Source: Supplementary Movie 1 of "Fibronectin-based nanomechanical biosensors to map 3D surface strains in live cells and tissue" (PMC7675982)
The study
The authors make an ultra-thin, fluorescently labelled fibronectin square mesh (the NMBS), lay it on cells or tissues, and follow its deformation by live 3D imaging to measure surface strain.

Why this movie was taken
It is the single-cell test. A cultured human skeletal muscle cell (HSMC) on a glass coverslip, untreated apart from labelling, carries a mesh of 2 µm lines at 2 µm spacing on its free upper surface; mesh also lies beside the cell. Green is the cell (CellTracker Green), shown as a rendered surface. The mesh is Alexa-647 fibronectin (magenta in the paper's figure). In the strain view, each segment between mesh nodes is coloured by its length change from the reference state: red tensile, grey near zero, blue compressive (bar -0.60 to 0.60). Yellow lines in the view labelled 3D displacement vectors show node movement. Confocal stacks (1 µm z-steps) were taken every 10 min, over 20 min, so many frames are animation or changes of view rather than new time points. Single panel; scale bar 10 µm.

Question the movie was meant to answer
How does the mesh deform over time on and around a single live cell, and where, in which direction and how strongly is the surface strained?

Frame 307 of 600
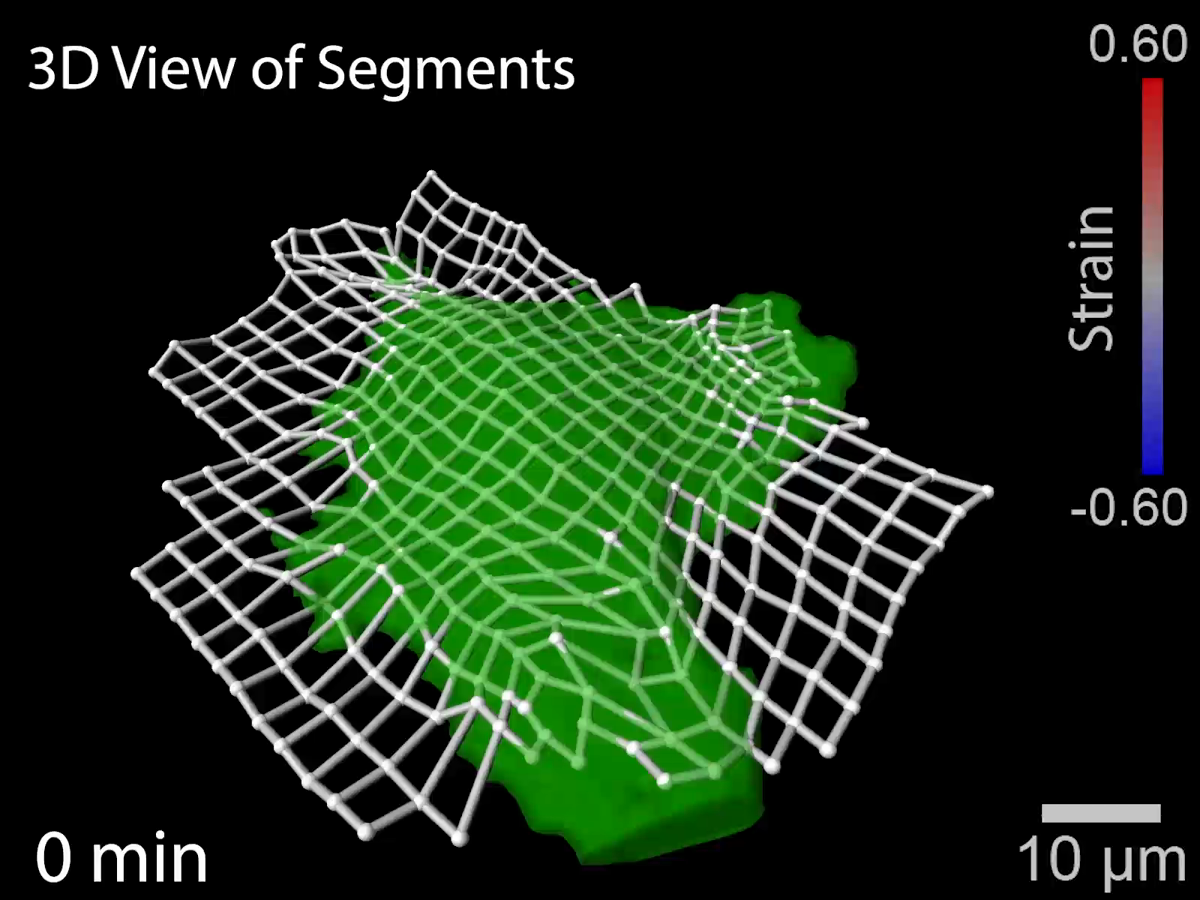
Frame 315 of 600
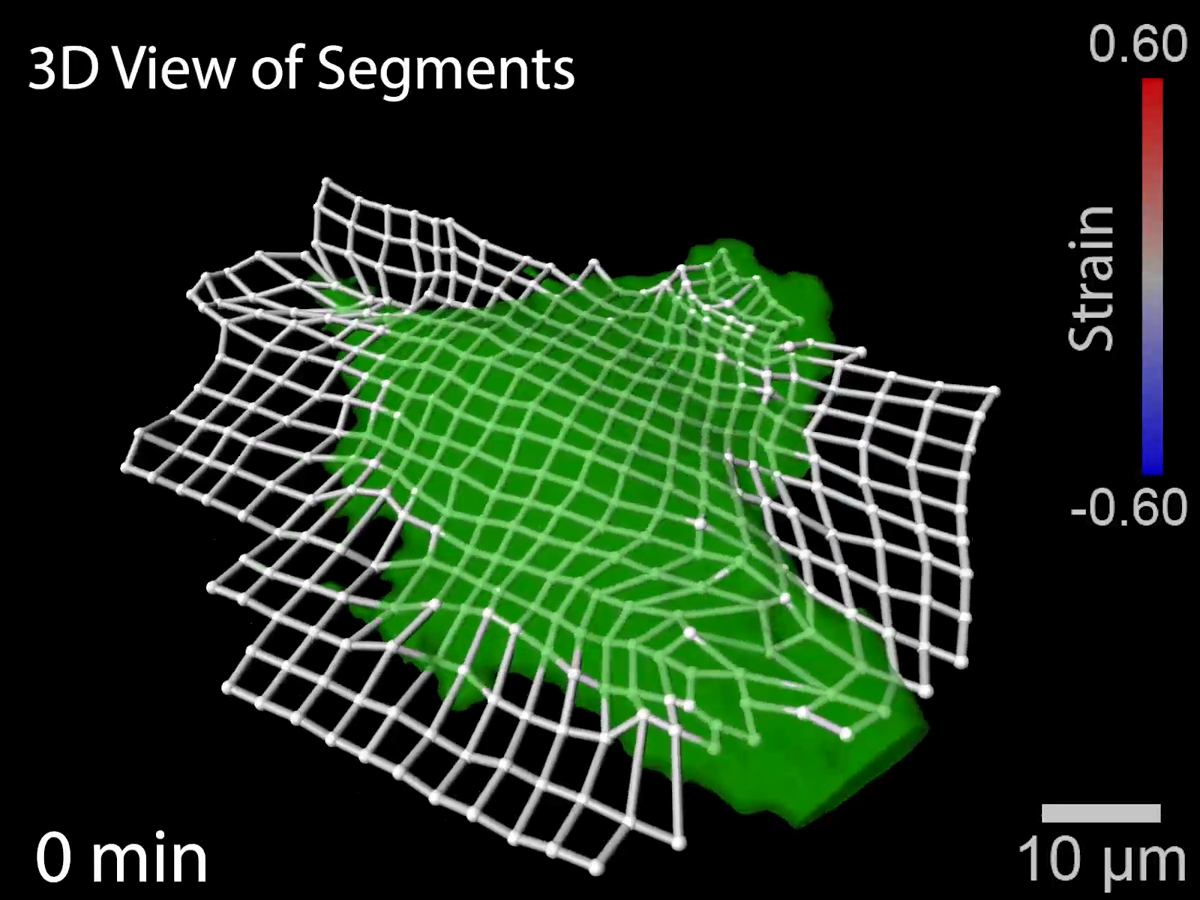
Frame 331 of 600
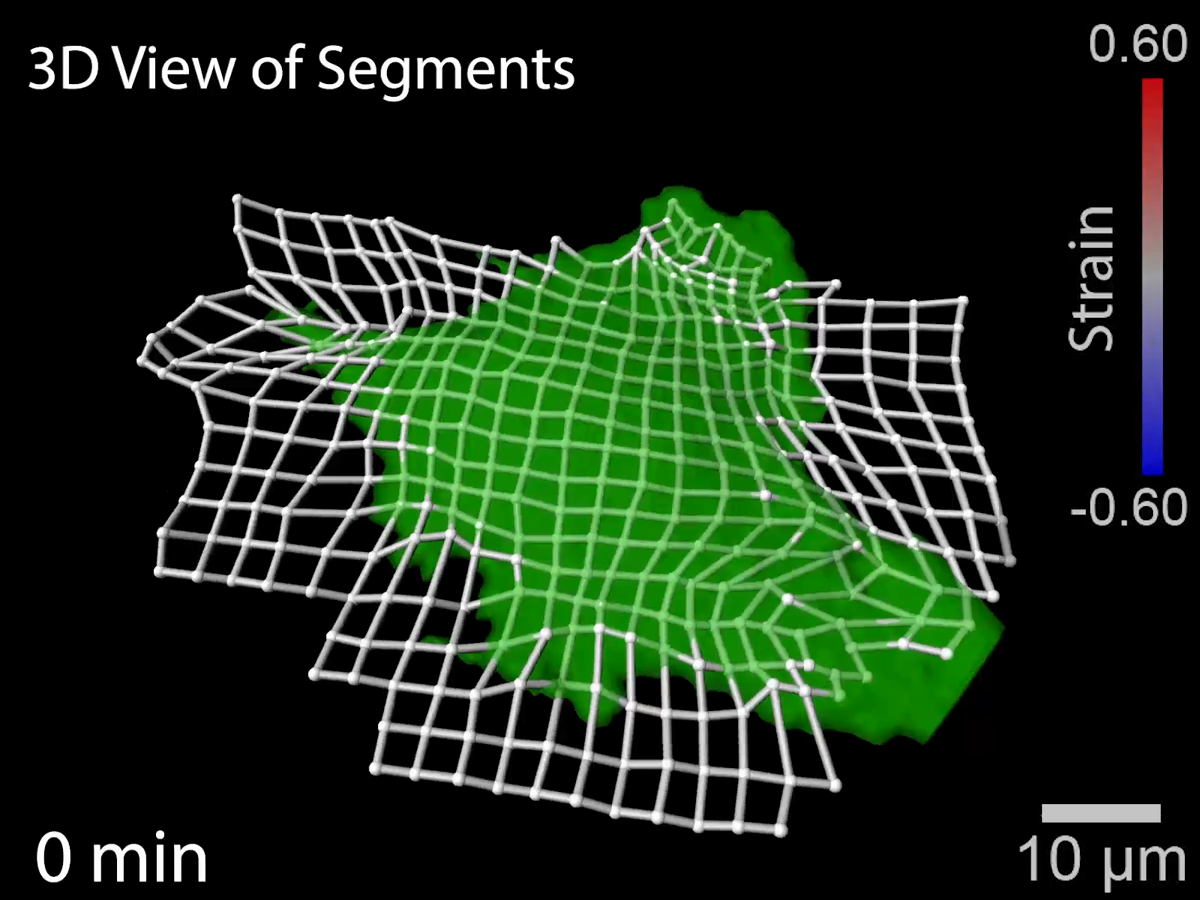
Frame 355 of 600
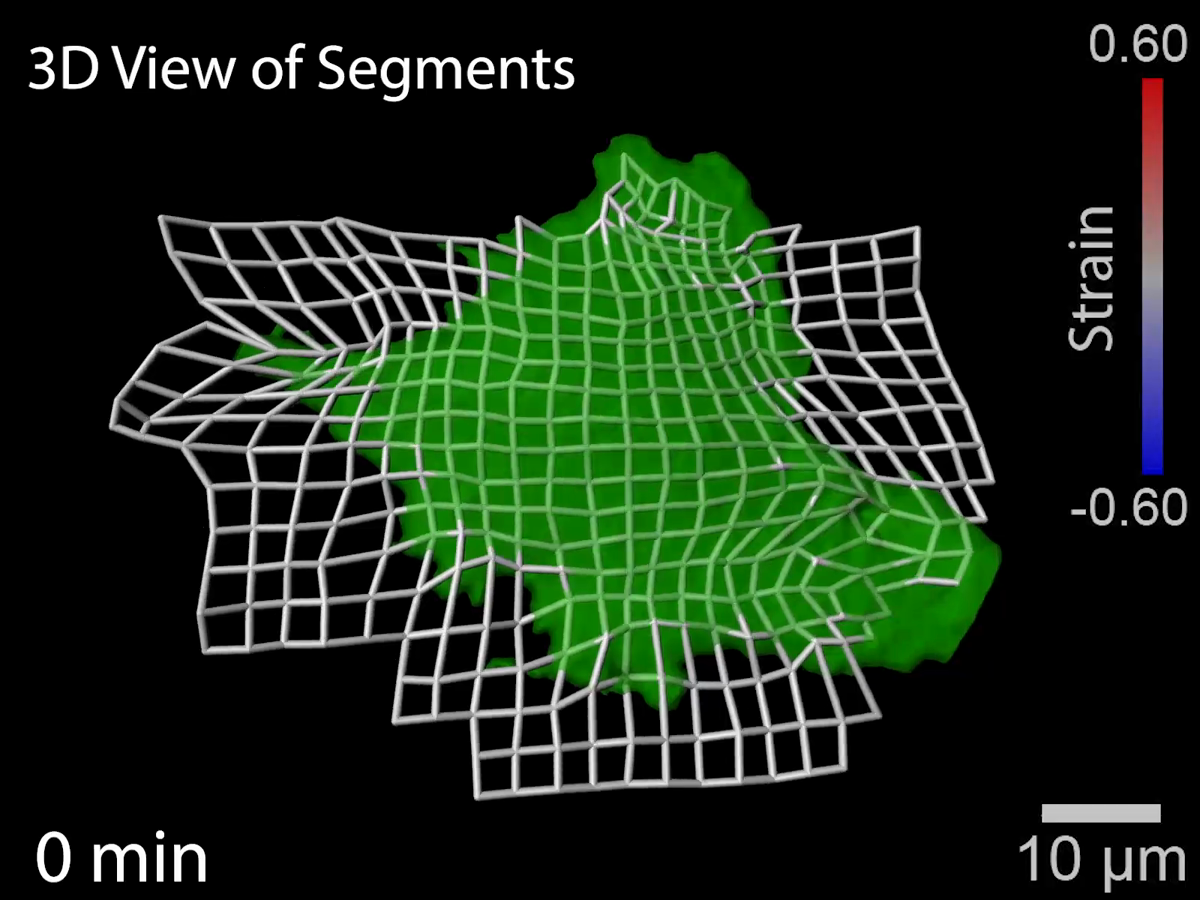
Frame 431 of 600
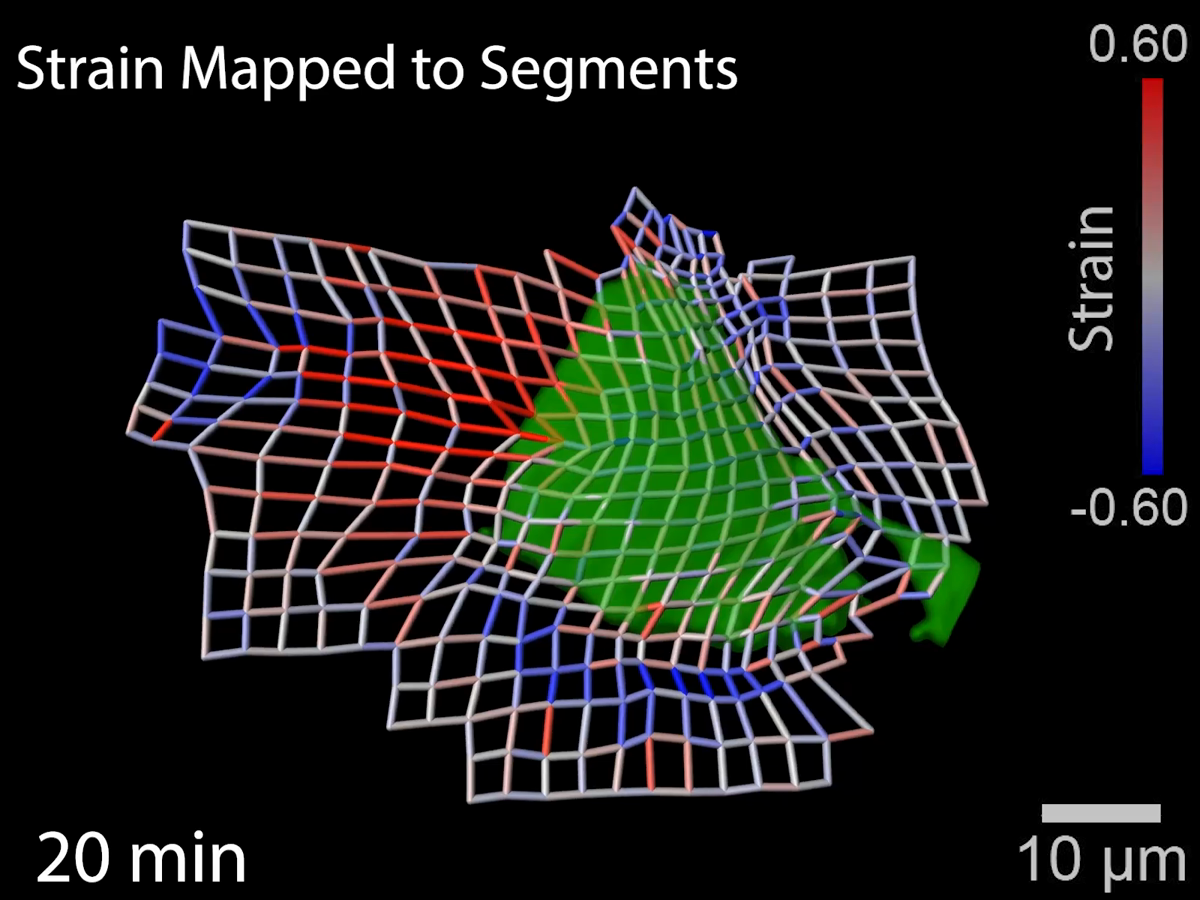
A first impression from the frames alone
Some of the 'tension' and 'compression' may be the mesh returning toward its made spacing, not being deformed away from it. Seen: at 0 min, before any strain is assigned, lines already converge at the base of the narrow arm and are drawn out beyond its tip, yet all segments read neutral. After the arm withdraws, the bundled region opens into a more regular grid. By eye, the most tensile segments there are only modestly longer than those on open glass. The drawn-out lines beyond the tip shorten and read compressive. Known: the mesh was made with 2 µm lines at 2 µm spacing, so a node repeat of about 4 µm is an absolute length standard. Inference: with a deformed 0 min reference, part of the reported signal is release of an earlier deformation, so mechanical state and strain sign could disagree in places. The strain map alone cannot show this.

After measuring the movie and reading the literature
Part of the mapped strain undoes earlier distortion
When one muscle cell pulled in its narrow arm, 26 of the 29 mesh segments mapped as most stretched had begun shorter than mesh on bare glass, so about half of their mapped stretch (45-66% with four choices of glass reference) was recovery of missing length and the rest was stretch beyond it.

What could not be tested comes first: there is no image of a relaxed mesh, no exported 3D coordinates and only one cell at three times. Cause, tension and elastic recoil stay untested. What follows is geometry.

The movie follows a fibronectin mesh on a muscle cell whose narrow left arm withdraws within 20 minutes. The raw mesh is bundled at the arm's base at 0 min and open by 20 min. I placed nodes by hand at 0, 10 and 20 min and scaled 204 segments to mesh on bare glass at lower left. The measurement follows the drawn colours (rank correlation 0.94) and the paper's 3D values, 102% against 110% in tension and 38% against 39% in compression.

Of the 29 reddest segments, 26 began below 0.9 of glass length. Their mean went 0.68, 0.98, 1.12, and 15 ended above 1.1. Choosing the vacated region by position gave the same picture: 26 of 35 began short and 19 ended overstretched. Control mesh on glass showed no return (10 of 21 nearer the reference, as chance would give). Of the 11 bluest segments, 9 began above 1.1 and their mean fell from 1.49 to 0.98.

Evidence against a strong version: a second glass block is narrower and taller. With its units, the recovery share drops from 63% to 47% in the reddest segments, from 56% to 42% in the ROI 1-like set and from 59% to 38% in the ROI 2-like set; only 4 of 8 ROI 1-like and 0 of 8 ROI 2-like segments then end nearer the reference. An initial slope of 20-30 degrees would take off a further few percent, though steeper slopes conflict with the paper's 3D strain. From 10 to 20 min most red segments (20 of 29) move away from the reference. Segments whose colour and absolute length disagree beyond noise number only 10 of 61 tensile and 5 of 25 compressive.

So the supported claim is narrower than the one first made: on this cell, the mapped strain mixes recovery of earlier distortion with new deformation, in roughly equal parts for the tensile region and with recovery dominating beyond the tip. The proposed refutation is met in part, since many tensile segments end far above glass length, though few began at it.

The paper defines strain from the first observation, plots this cell only that way, and notes application deformation for cardiomyocytes. Neither other movie opened shows a measured return. Lattice spacing as a stress-free reference is established (PMC5056408). This is an ordinary reading caution with numbers attached; 3D coordinates plus a detached-cell image would decide it.

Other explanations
1) All deformation is away from a relaxed state. Against: 26 of 29 reddest segments start below 0.9, and 23 of 29 still do with the other glass block. 0.03.
2) Foreshortening on the domed cell. For: my lengths are 2D. A 20-degree initial slope lowers the red/ROI 1 share to 59/53%, 30 degrees to 54/49%, 40 degrees to 45/42%. Against: slopes of 30 and 40 degrees would cut ROI 1 strain to 75% and 54%, against the paper's 3D 110%. Contributing 0.4; main cause 0.05.
3) Bare-glass mesh is itself distorted. For: the second block is about 9% narrower and 13% taller, and the ROI 1 and ROI 2 shares then fall below half. This limits the size of the effect, not its presence in red segments. As limiter 0.5; as full explanation 0.07.
4) Mis-tracked nodes where lines bundle. For: the paper needed manual correction, and my placement is also by hand. Against: neighbours agree, and the unsegmented mesh shows bundling then opening. 0.05.
5) Selection by colour. Against: choosing by position gives 61% (45% with the other block), and noise alone gives a start of 0.91. 0.03.

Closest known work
PMC7675982 (source, opened): same data; states the first-frame reference and notes application deformation for cardiomyocytes; no absolute recomputation for the HSMC.
Nearest other paper opened: PMC5056408, confocal reference-free traction microscopy (passages): a printed lattice of known spacing, relaxed with springs of set length, gives the stress-free state without removing cells. Same principle; differs in being an elastic substrate below the cell with force readout.
Abstract openings only: PMC13335583 (stress-free reference and pre-stress in viscoelastic traction microscopy); PMC5702617 (probe for relaxed vs stretched fibronectin).
Left as new: only the numbers for this one cell's apical mesh. The principle is known.

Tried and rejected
My earlier claim that over half of the strong strain is recovery is withdrawn: it holds with the lower-left glass block but not with direction-specific units from the bottom block. Using 4 µm by the on-screen bar was rejected as main unit because bars in perspective views are unsafe and mesh pitch against the bars looks inconsistent between figure panels by eye. Automatic scale-bar detection failed (label text included). No 3D reconstruction from the orbit views was made; slope sensitivity was used instead. The first reader's 'only modestly longer' holds for the average (1.12-1.20) but not for the longest segments (1.4-1.5 with the first unit). 'All neutral at 0 min' is true by definition and is not evidence.

